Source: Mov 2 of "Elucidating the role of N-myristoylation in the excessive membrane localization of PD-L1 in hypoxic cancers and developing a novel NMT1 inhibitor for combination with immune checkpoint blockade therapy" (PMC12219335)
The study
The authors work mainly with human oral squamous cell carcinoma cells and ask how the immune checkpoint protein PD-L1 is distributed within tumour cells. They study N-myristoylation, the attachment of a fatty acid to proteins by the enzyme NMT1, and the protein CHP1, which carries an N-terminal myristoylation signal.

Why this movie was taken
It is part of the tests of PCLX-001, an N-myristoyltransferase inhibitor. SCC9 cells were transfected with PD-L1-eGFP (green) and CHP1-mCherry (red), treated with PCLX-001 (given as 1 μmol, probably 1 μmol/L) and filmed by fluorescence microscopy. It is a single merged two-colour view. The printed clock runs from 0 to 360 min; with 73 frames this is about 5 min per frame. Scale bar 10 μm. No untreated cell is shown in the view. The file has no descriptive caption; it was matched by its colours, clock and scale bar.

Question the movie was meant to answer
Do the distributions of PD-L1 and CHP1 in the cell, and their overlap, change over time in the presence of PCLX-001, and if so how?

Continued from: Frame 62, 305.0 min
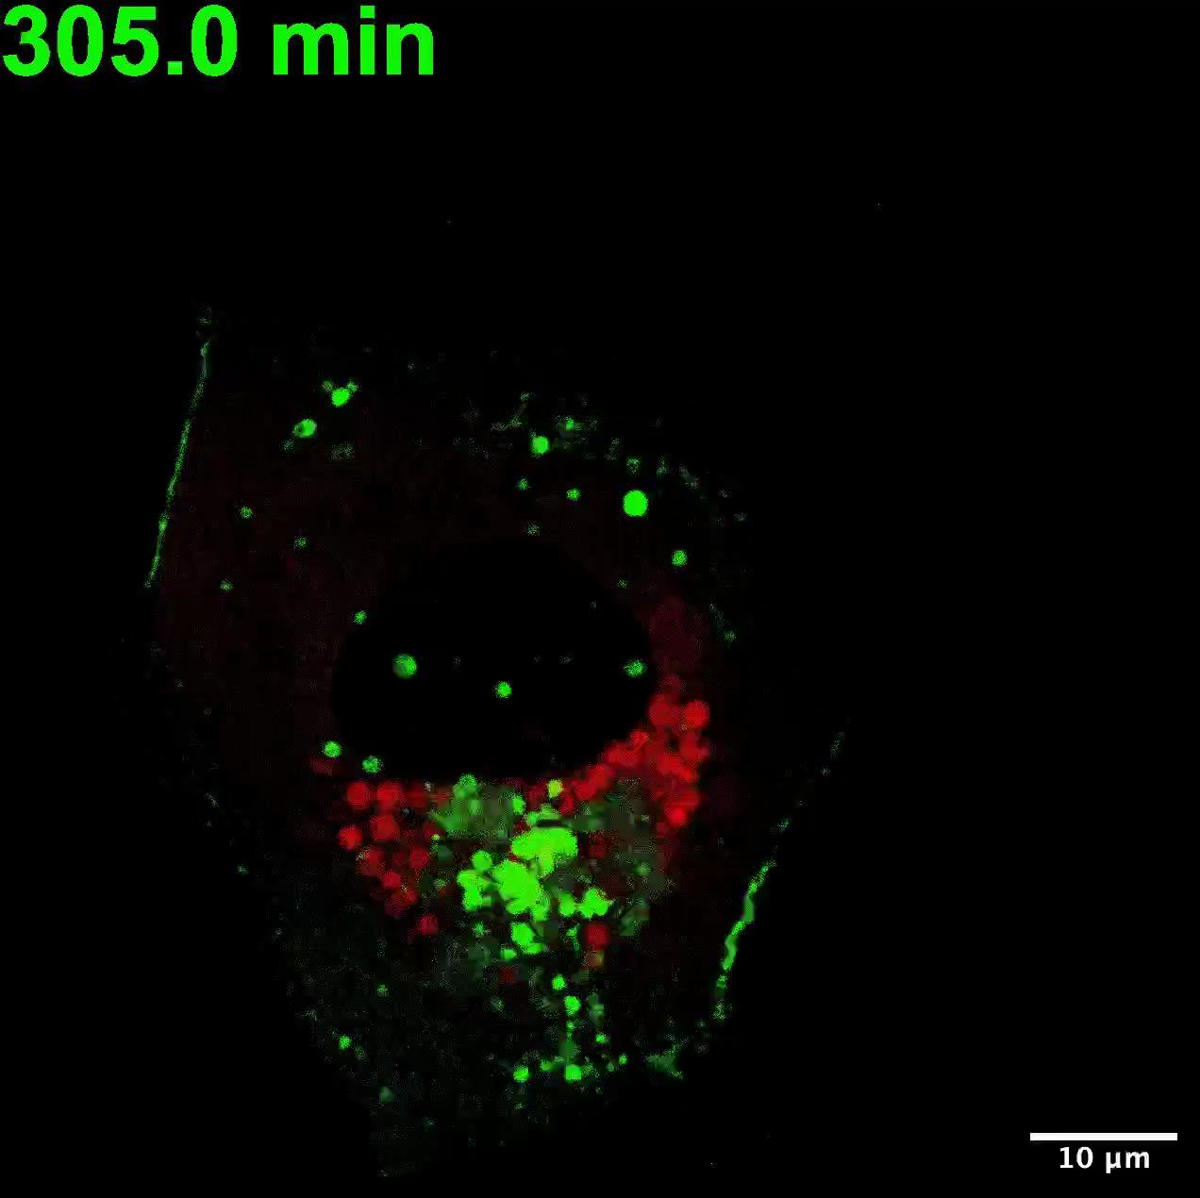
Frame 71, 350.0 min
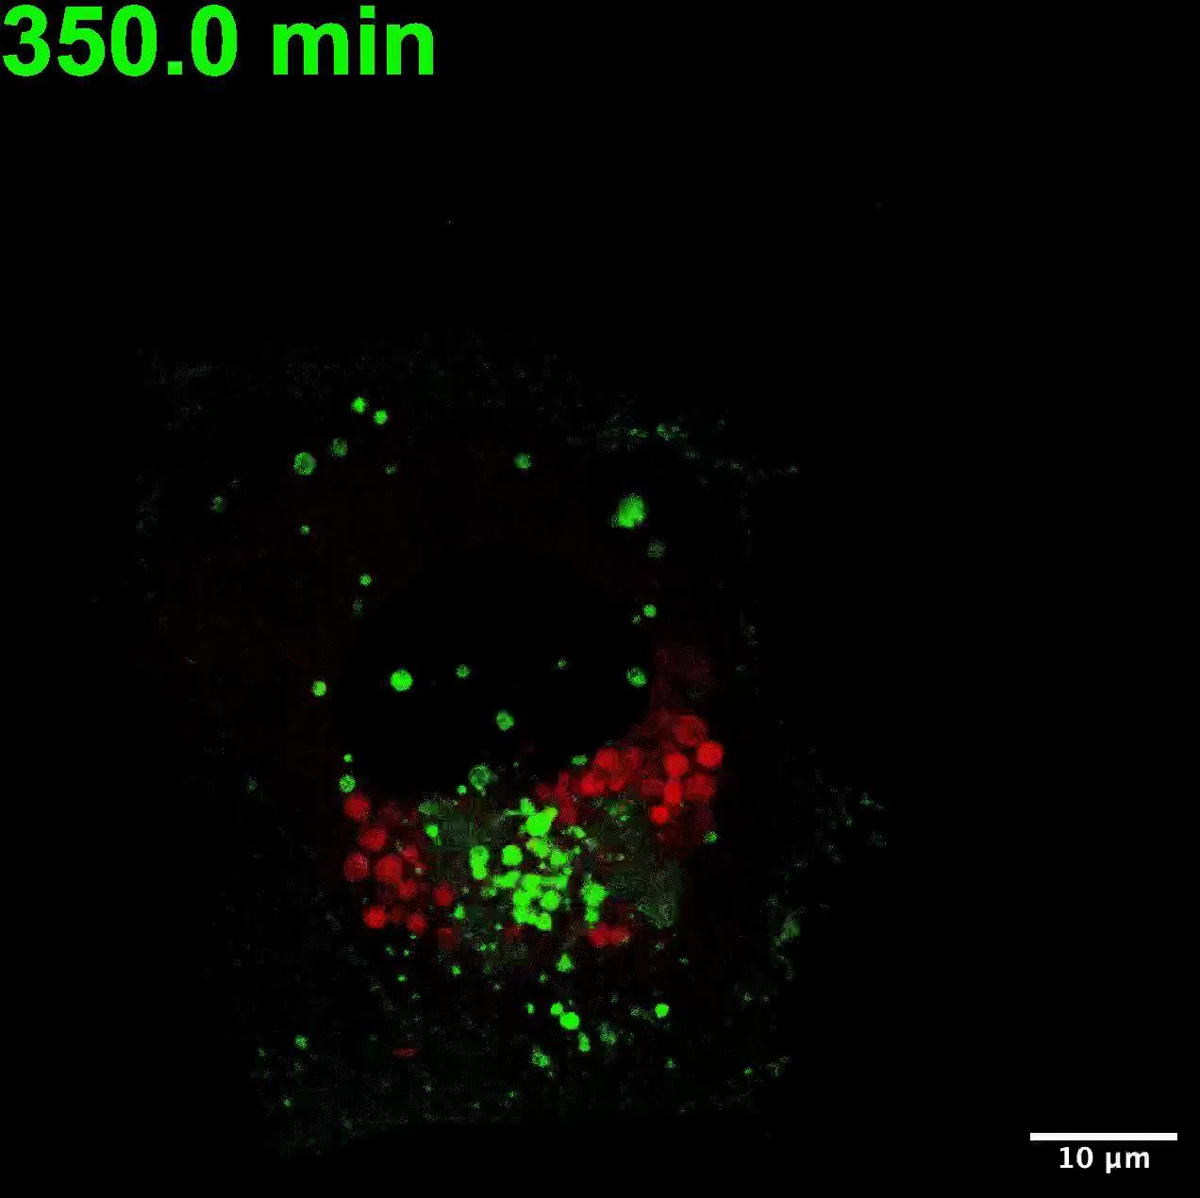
The cell is spreading its tapered end instead of advancing, and its PD-L1 surface outline disperses as the margins change shape. The taper broadens into a wide, nearly straight front by 330-350 min, while the nucleus and PD-L1 core hardly move. The two surface lines persist to 320 min, break up by 330-335 min and survive only as scattered puncta. Thin lamellae would spread the same PD-L1 over flatter membrane, so the loss could be geometric; endocytosis or focus could add to it, especially as diffuse CHP1 also dims.

The PD-L1 core loosens from fused-looking clumps into separate round vesicles, beside a persistent faint mesh that fits Golgi or recycling membranes. PD-L1 carriers gather near the front at 320-335 min, then scatter.

CHP1 vesicles stay on both flanks, with one stray body near the front at 350 min. The mixed structure toward the taper is no longer clear, so overlap has not risen. The dispersed surface PD-L1 could reflect PCLX-001, but spreading explains it as well.

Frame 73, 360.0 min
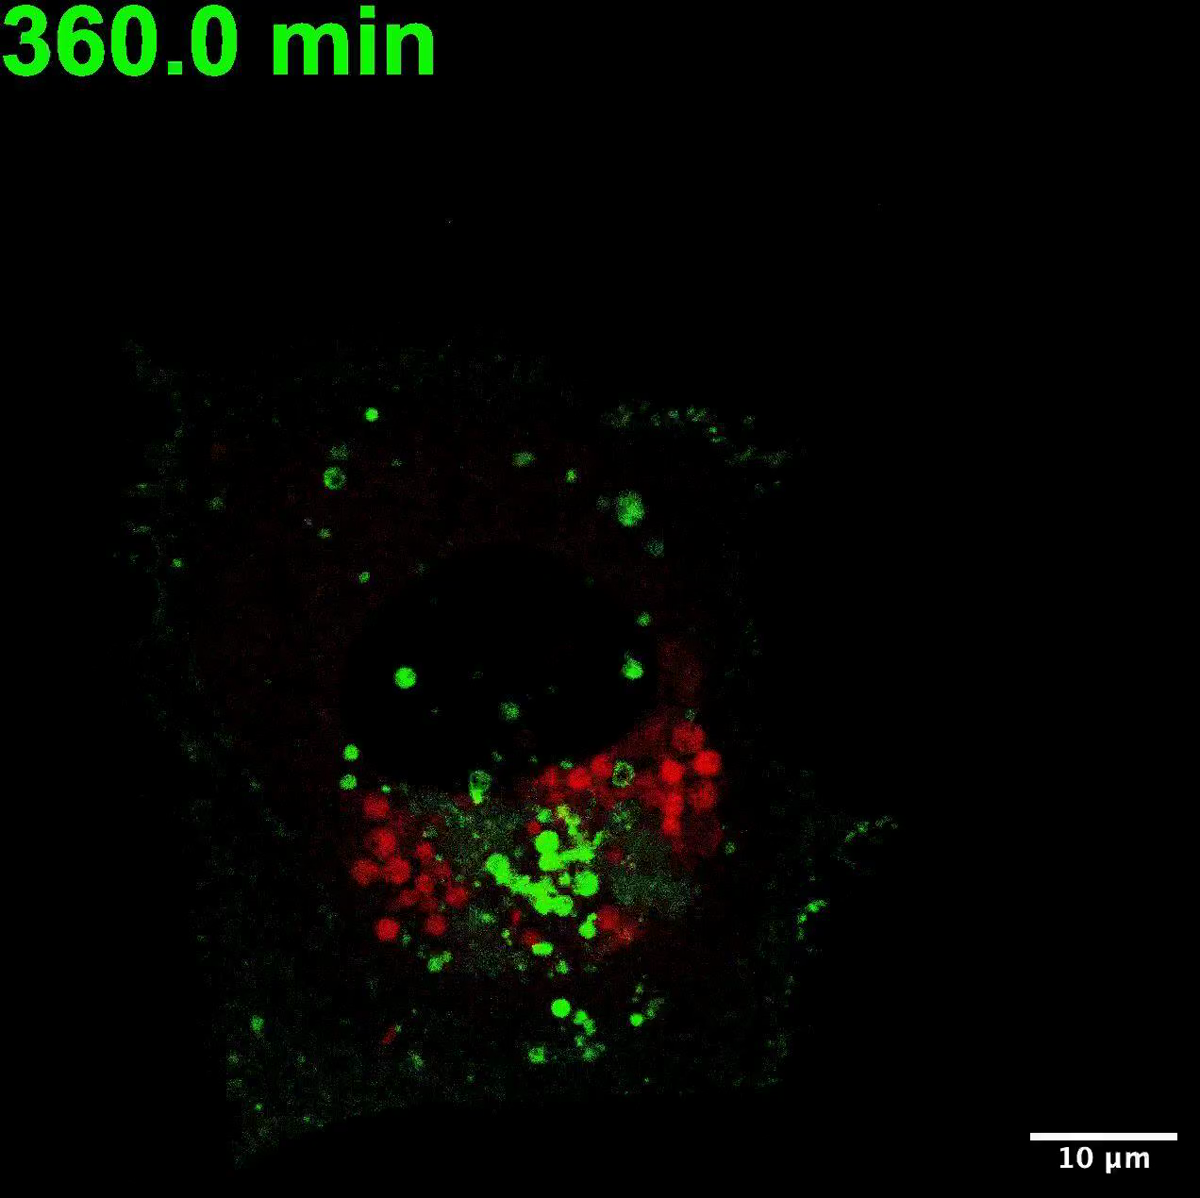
The cell keeps PD-L1 and CHP1 in almost fully separate membranes at the end of the six hours. The separate round PD-L1 vesicles in the core draw together again, forming a fused-looking chain by 360 min. Earlier chains came apart, so docking is likelier than fusion. The faint PD-L1 mesh persists around them, and CHP1 vesicles keep to both flanks.

A PD-L1 ring appears within the CHP1 collar at 355 min and remains at 360 min, fitting PD-L1 in the limiting membrane of an endosome packed among CHP1 vesicles. Only a small spot at the core's edge looks mixed.

Thin PD-L1 lines show along both sides at 355 min, one partly inside the spread margin, then fade by 360 min. They are far fainter than the outline before 265 min, so some surface PD-L1 remains but the strong outline has not come back; thin, spread membrane, focus or real loss could each explain that.

Against the start, when about a quarter of the CHP1-rich area also held PD-L1, almost none does now. The movie therefore shows the two pools sorting apart during continual rearrangement. Without an untreated cell or known dosing time, it cannot show whether PCLX-001 drove this.

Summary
This SCC9 cell moves PD-L1 and CHP1 from interleaved to well separated membranes. PD-L1 marks the surface, scattered vesicles and a core beside the nucleus that is probably Golgi and endosomes. CHP1 marks round bodies that are probably late endosomes or lysosomes. At 0 min the two pools interleave, with mixed bodies toward the tapered end. By 60 min CHP1 mostly flanks the PD-L1 core; its collar closes at 75 min, opens by 100 min and re-forms by 135 min, as vesicles move both ways, probably on microtubules. PD-L1 clusters repeatedly crowd and loosen. The cell centre reverses direction: from about 30 to 100 min the nucleus and core move 7 µm away from the retracting taper, then from about 135 to 305 min return 12-13 µm toward it, before the taper broadens into a wide front. The surface PD-L1 outline is brightest on the long edge and its neighbour at 200-255 min, drops sharply by 270 min, reappears in short strips at 290-320 min and is nearly gone from 335 min. At the end CHP1 forms two flanking groups clear of the PD-L1 core.

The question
The movie answers the descriptive part well, and whether PCLX-001 causes the changes not at all. Overlap falls: about 24% of the CHP1-rich area also holds PD-L1 at 0 min, near 10% from 75 to 180 min, 6% at 195-250 min and 1% after 305 min. Much of the fall comes in the first hour, but it continues, and after 285 min CHP1 also stands farther from PD-L1. CHP1-rich area stays similar after 75 min, so the later fall is not simply loss of CHP1 signal. It could be real sorting, or eGFP dimming as shared endosomes acidify. Fine peripheral PD-L1 puncta thin out as well. The late loss of outline is not matched by dimmer PD-L1 vesicles, yet spreading, focus or endocytosis could cause it. CHP1 shows no shift from vesicles into cytosol; in other cells PCLX-001 moved the myristoylated kinase Src from membranes to cytoplasm (PMC7582192). One cell, no untreated control and unknown dosing time prevent attribution.

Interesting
1. CHP1 bodies look round and filled, clearest at 265 and 360 min, whereas some PD-L1 vesicles are rings. CHP1-mCherry, or mCherry cut from it, may accumulate inside lysosomes, where mCherry stays fluorescent and can be cleaved from its partner (PMC3931630). Then these bodies might not report myristoylated CHP1. Confidence is low to moderate. Test with LAMP1, untagged CHP1, a myristoylation-dead mutant and super-resolution imaging.

2. The PD-L1 core and its CHP1 flanks survive a full reversal of movement, suggesting that the microtubule centre organises both pools. I am confident of the arrangement, moderately of the cause. Test with Golgi, Rab11 and centrosome markers, and by nocodazole or dynein inhibition.

3. The pools separate most clearly after 285 min. In other cancer cells NMT inhibition impairs lysosomal degradation and removes the myristoylated adaptor LAMTOR1 from lysosomes, the latter measured after two days (PMC7371688), so a drug effect on lysosomes independent of CHP1 is possible but speculative. Confidence in the separation is high, in a drug link low. Test with vehicle-treated cells, known dosing times and LAMTOR1 imaging.

